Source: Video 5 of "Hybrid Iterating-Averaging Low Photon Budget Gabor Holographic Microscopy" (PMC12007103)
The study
The authors develop a reconstruction algorithm, iterative Gabor averaging (IGA), for in-line holographic microscopy with very little light. They compare it with two other algorithms (GS and GA), looking at camera shot noise and the twin image, a diffraction-like artefact of holographic reconstruction.

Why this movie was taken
It is the low-light, IGA-processed case in a set of high-speed recordings of live human spermatozoa. No label or stain is used; grey levels show reconstructed phase (optical delay through the sample), but no grey scale bar is given. Red, green and blue laser holograms (635, 532 and 450 nm) were taken in one shot through a 20X, 0.46 NA objective; each trio gives one phase image. Exposure 0.3 ms; 300 frames at 90 fps, about 3.3 s. The printed clock reads seconds and hundredths. Single panel; scale bar 20 µm.

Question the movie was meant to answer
How do moving sperm cells, including their thin tails, and the background appear when low-light holograms are reconstructed with this algorithm?

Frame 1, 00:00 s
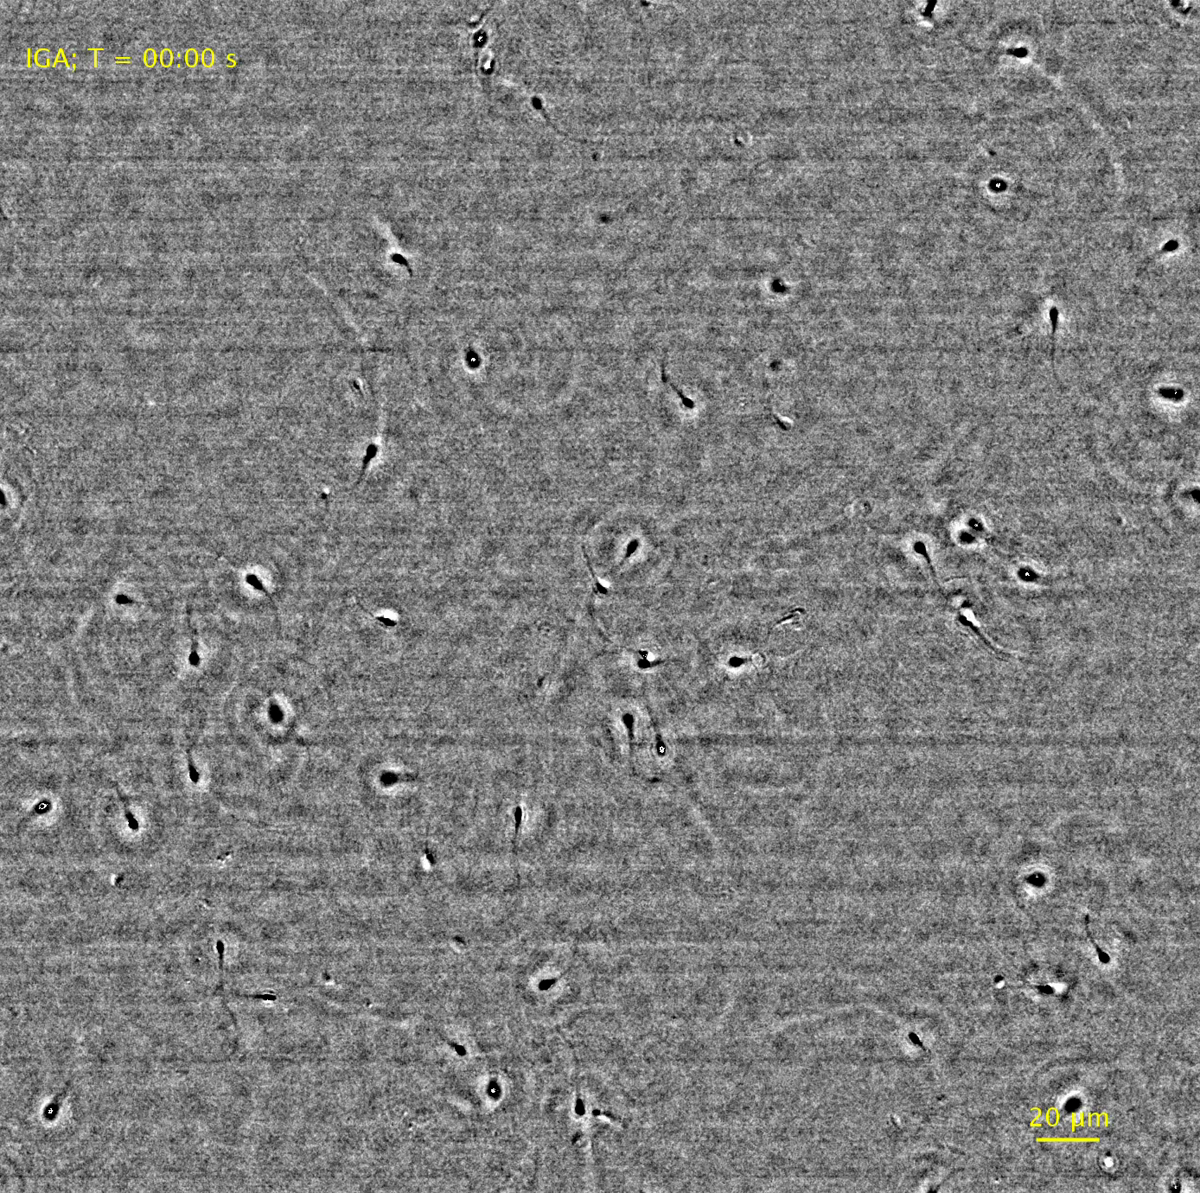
Each cell here is a live human spermatozoon, built to carry a paternal genome: a compact head of tightly packed chromatin, a midpiece sheathed in mitochondria, and a flagellum about 50 µm long. In human sperm generally, dynein motors along the axoneme burn ATP to slide microtubule doublets, and the resulting bends travel from neck to tip, pushing the cell forward while the head yaws and often rolls. Those beats typically run at 10–20 Hz, so 90 fps should sample each several times, and a 0.3 ms exposure should nearly freeze them. The recording probes whether such thin, fast flagella can still be followed with so little light.

At this instant several dozen sperm lie scattered, with heads pointing in many directions and no shared heading. The dense heads delay light most and stand out strongly, whereas many flagella can be followed for only 10–25 µm before sinking into the noise, probably because they taper and leave the focal plane. A few show longer, curved tails, consistent with bending. Heads differ in outline and contrast, which may reflect tilt, roll or depth; rings around some are holographic residue, not cell structure. One still cannot separate swimmers from immotile cells.

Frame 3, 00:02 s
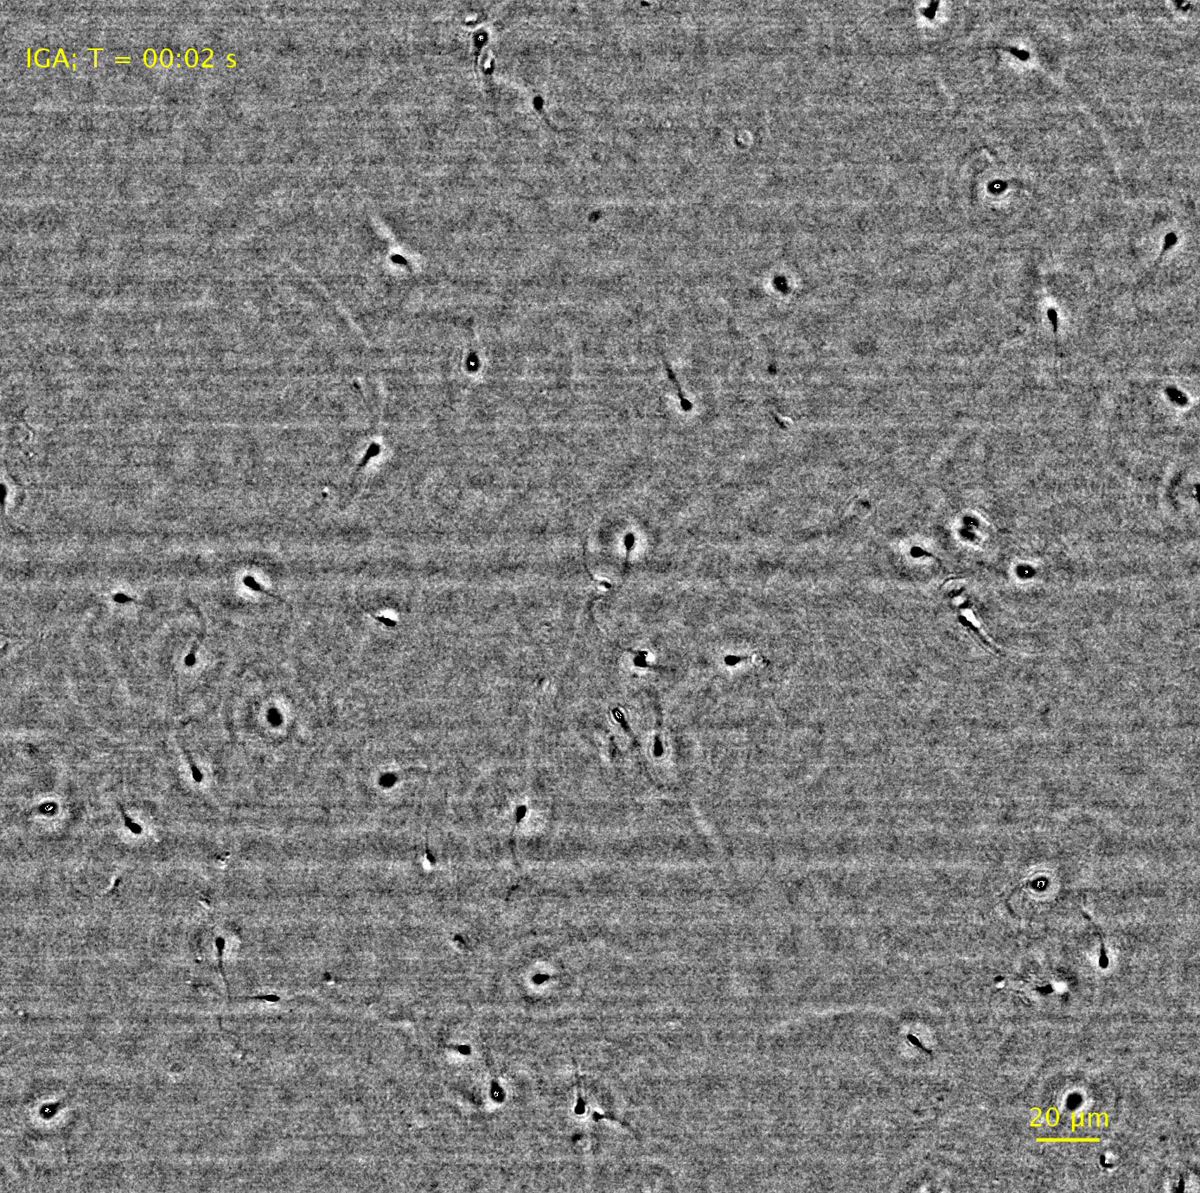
Flagellar beating is already turning the heads, while carrying the cells forward only slightly. The clock shows just 0.02 s, about a quarter to under half of a typical 10–20 Hz beat. The sperm beside the close pair of heads swings its head and neck through a large angle, and another near the centre straightens a previously kinked neck. Their heads barely shift, as expected when a bend forming at the neck pushes the head sideways and the head yaws back against it. A sperm in the central side-by-side pair moves its head roughly 3 µm, a rapid instantaneous displacement that includes sideways wobble and cannot be read as progressive speed.

Other cells, such as the one with the long arched tail below the close pair, hardly change. They may be immotile or attached, or simply between strokes. The bright spots appearing inside some heads may mark roll or a depth change, but could also be phase-reconstruction artefacts.

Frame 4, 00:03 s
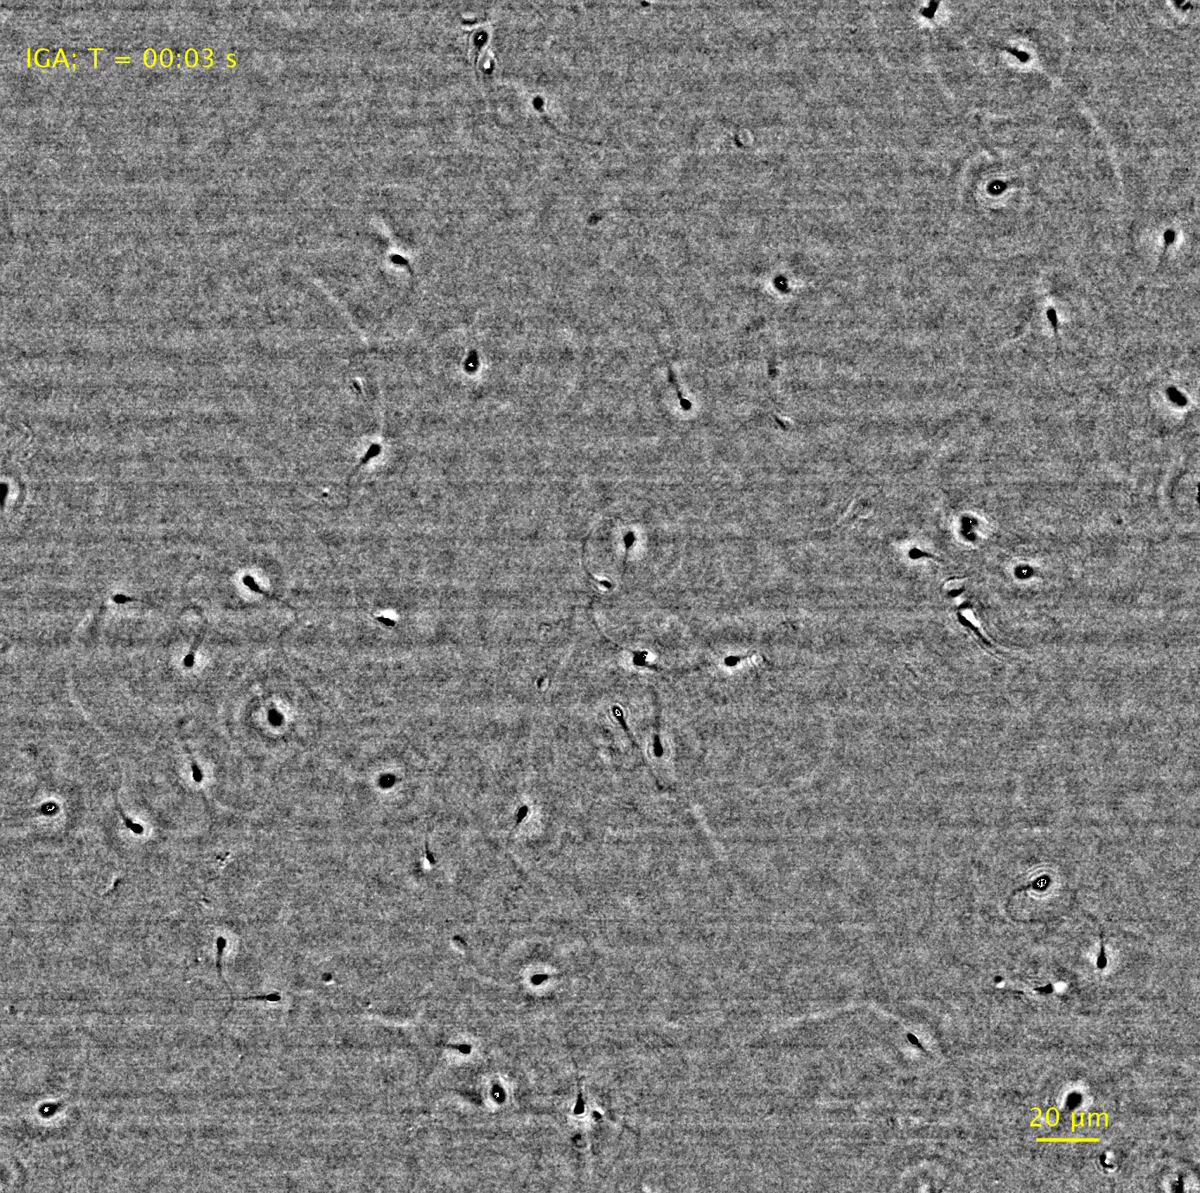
The flagella are changing shape within a single 11 ms step, about 0.1–0.2 of a typical 10–20 Hz beat, while most heads move less than about 1 µm. The sperm below the central side-by-side pair keeps its head in place as its neck swings from nearly straight to oblique, and one at lower left bends its tail into a hook close behind the head. Near the right edge, the cell next to the beaded pair brings its slanted neck and head into line. Dynein activity alternating between opposite sides of the axoneme probably drives these bends, with the head yawing against them.

The thin arc looping beside the central heads joins a head there, so it is that cell's own flagellum. It was nearly straight at 0.00 s and is now strongly curved, which makes this cell a beating one although its head has hardly left its spot.

The side-by-side sperm that shifted about 3 µm earlier now barely moves, supporting wobble rather than sustained travel. Cells with unchanged outlines remain undecided between immotile and between strokes.

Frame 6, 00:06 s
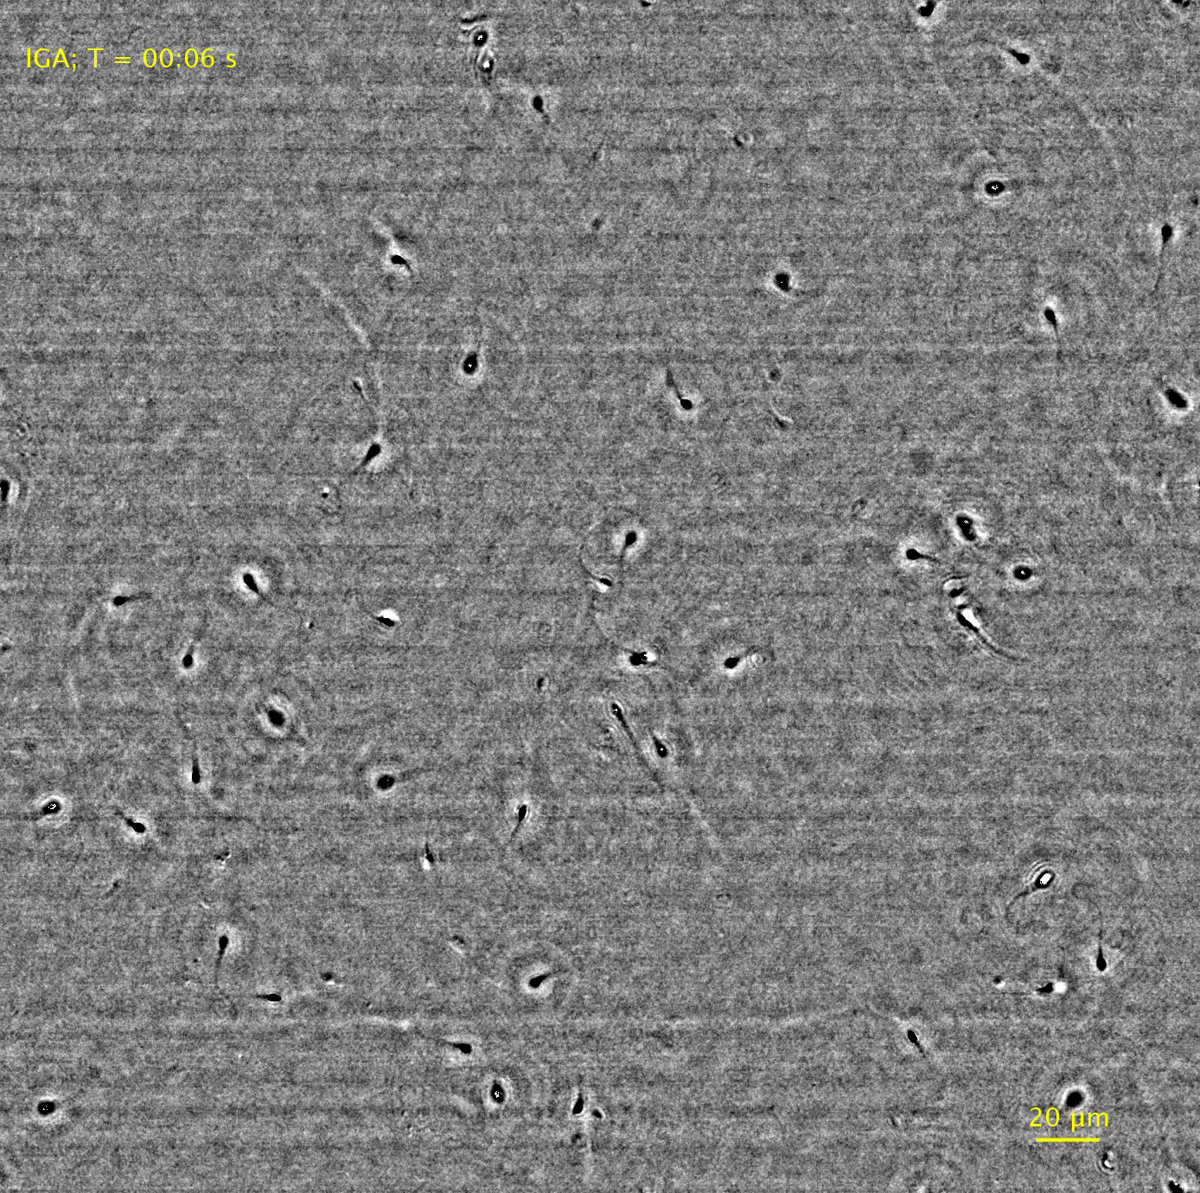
Several sperm carry bends along the flagellum and yaw against them, over about 22 ms, or 0.2–0.45 of a typical beat. The sperm with the drooping tail at lower left first bows its flagellum, then swings it to the other side, while its head shifts only about 1 µm. To its upper left, another turns its head and neck steadily from oblique to nearly upright. The right-hand cell of the central side-by-side pair tilts about 30° with its head nearly in place, again favouring yaw over travel. These turns outlast a single frame, so noise flicker is unlikely to explain them.

Near the upper right edge, one sperm's head moves roughly 1–2 µm as more of its tail becomes traceable, perhaps because the tail swings into the focal plane. Bright spots inside heads come and go, leaving roll and reconstruction artefact unresolved. The cell with the long arched tail keeps its posture beyond this fraction of a beat, making immotility or attachment somewhat more plausible.

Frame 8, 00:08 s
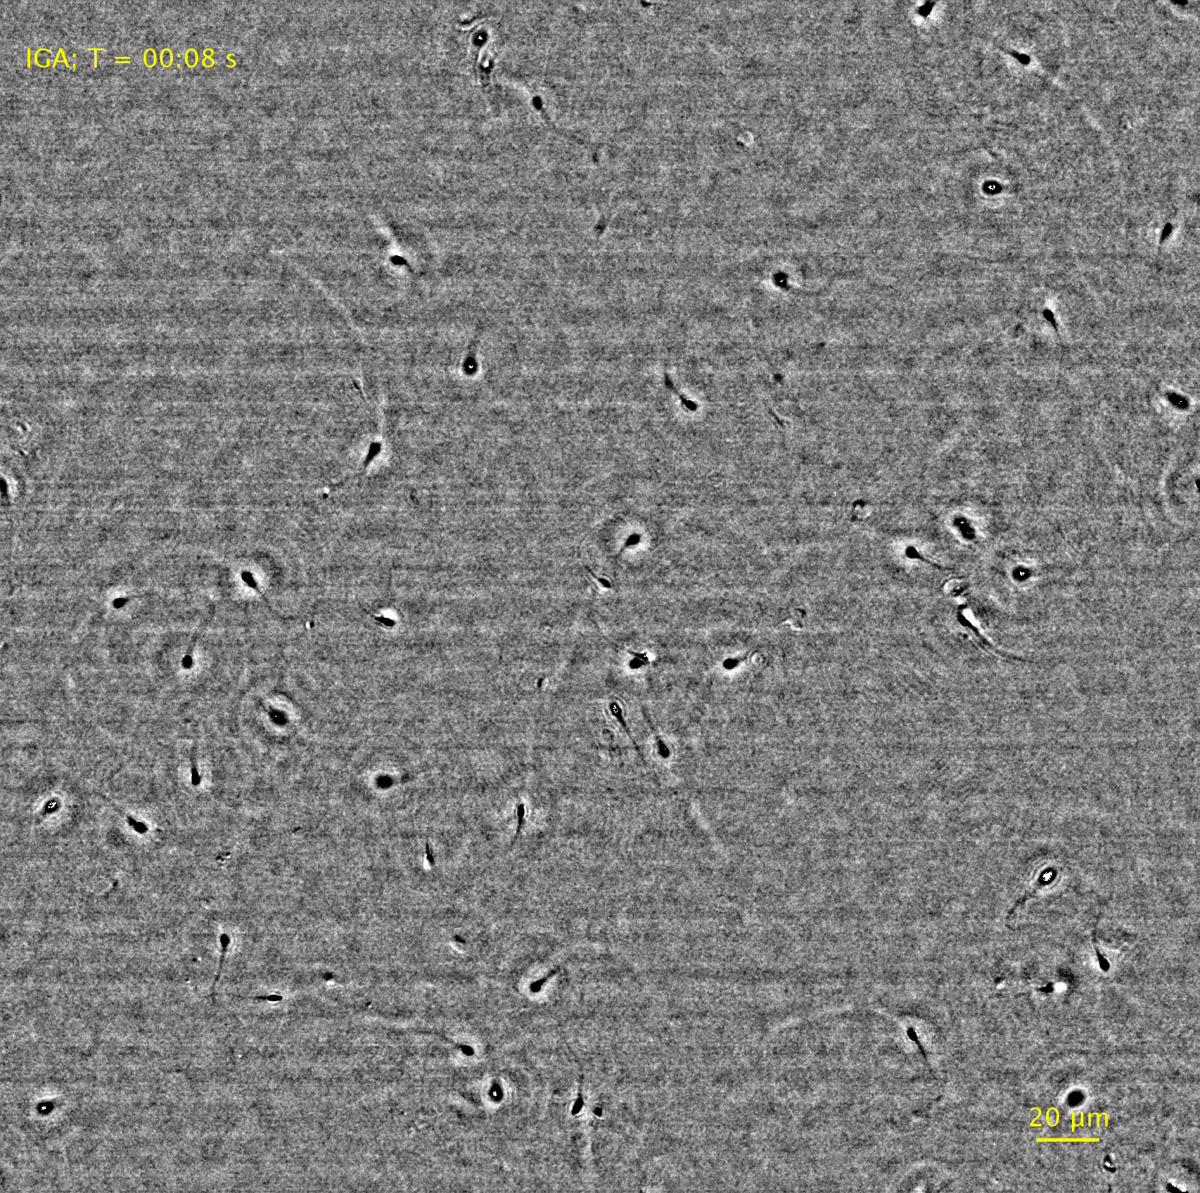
Motile sperm continue to pivot on alternating bends, while their flagella pass in and out of view in a way that suggests three-dimensional beating. Over another 22 ms, a sperm near the upper right edge turns from upright to oblique, the one above the central group swings its neck toward the lower left, and the sperm beside the beaded pair at lower right tips from nearly upright to oblique. Most heads move about 1 µm or less, so yaw still exceeds progress.

Near the centre, the sperm whose tail had looped now carries it much straighter again, with its head still within a few µm of where it began. Its flagellum therefore beats without carrying it away, as expected if the head is held by the glass.

Some pale arcs leave the cell on the side opposite its dark tail. They have kept their positions since 0.00 s while the heads beside them turned, so they are unlikely to be beating flagella and are more probably left by the image processing.

Only 0.08 s has elapsed, about one typical beat. The cell with the arched tail still holds its posture, further favouring immotility or attachment.

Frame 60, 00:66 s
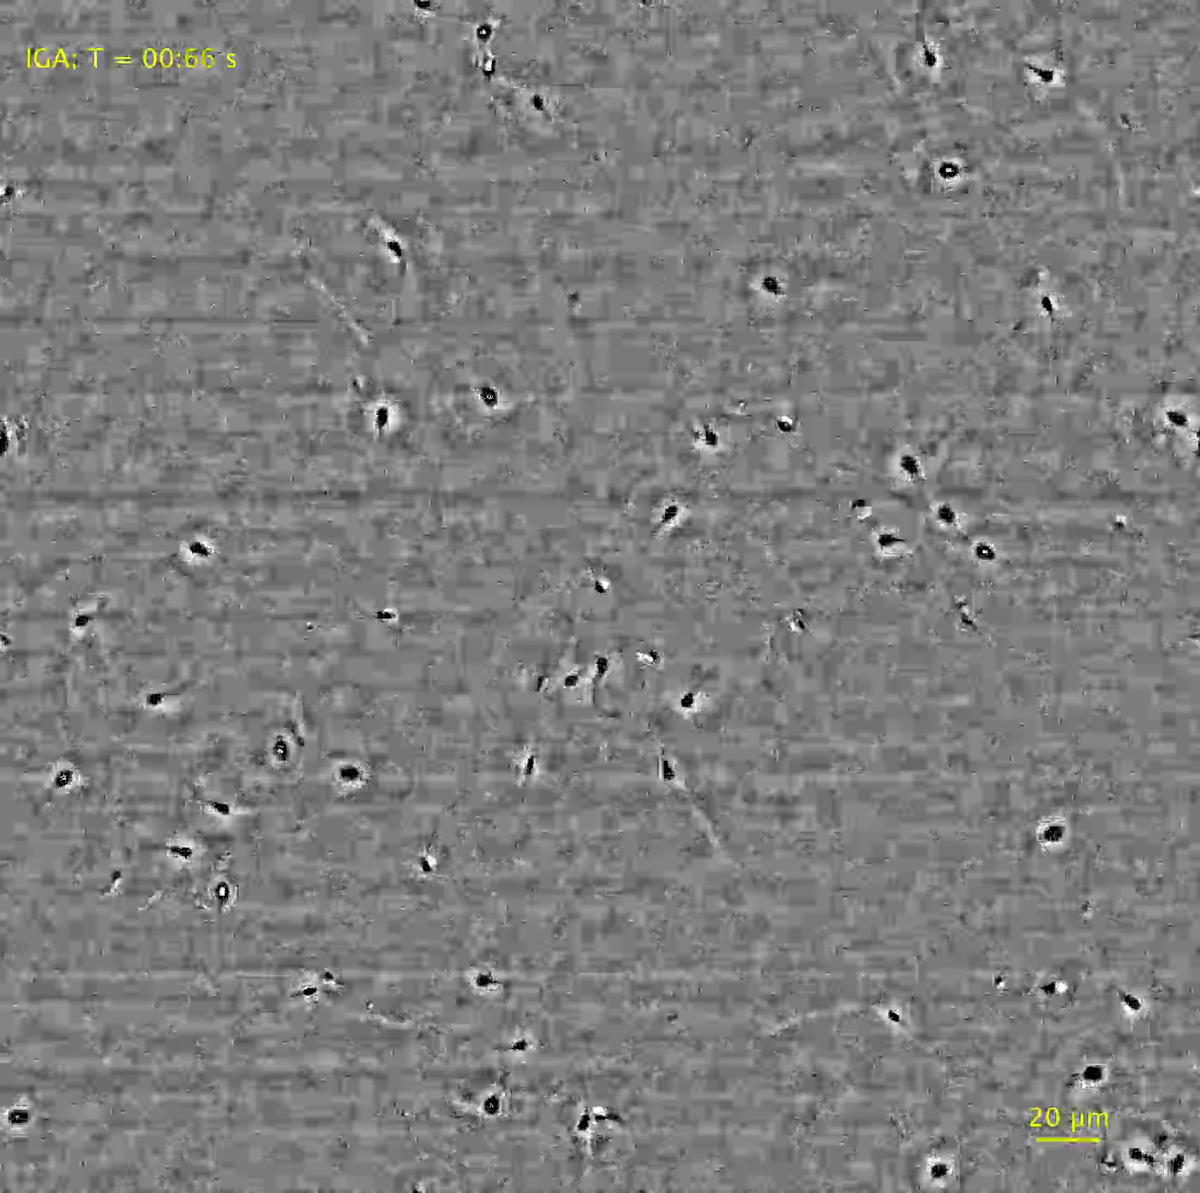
Net swimming now stands out from wobble: over 0.58 s, asymmetric drag on the flagellum has let repeated bends add up to forward thrust. The heads that can be followed swing from side to side at roughly 5–7 Hz, so this interval holds only three or four swings, which probably each reflect one beat. Many cells have moved about 10–19 µm, or 17–33 µm/s in a straight line. They include the ring-like sperm near the upper right and several at left. Their varied headings give no sign of a shared cue or flow.

Other cells stay within 1–3 µm, including the small one left of the central group and the one below the close pair at the top, so immotility or attachment is now likely for them. The cell with the arched tail leaves only a faint remnant in place; if a fixed background is subtracted, a cell that never moves should fade like this.

Several pale arcs have kept their positions while heads move along them, so they are probably traces of swimming paths left by background subtraction rather than flagella.

Since about 0.3 s the background has been smoother and blockier and neighbouring frames blend together, which hides tails, so their loss does not mean beating stopped.

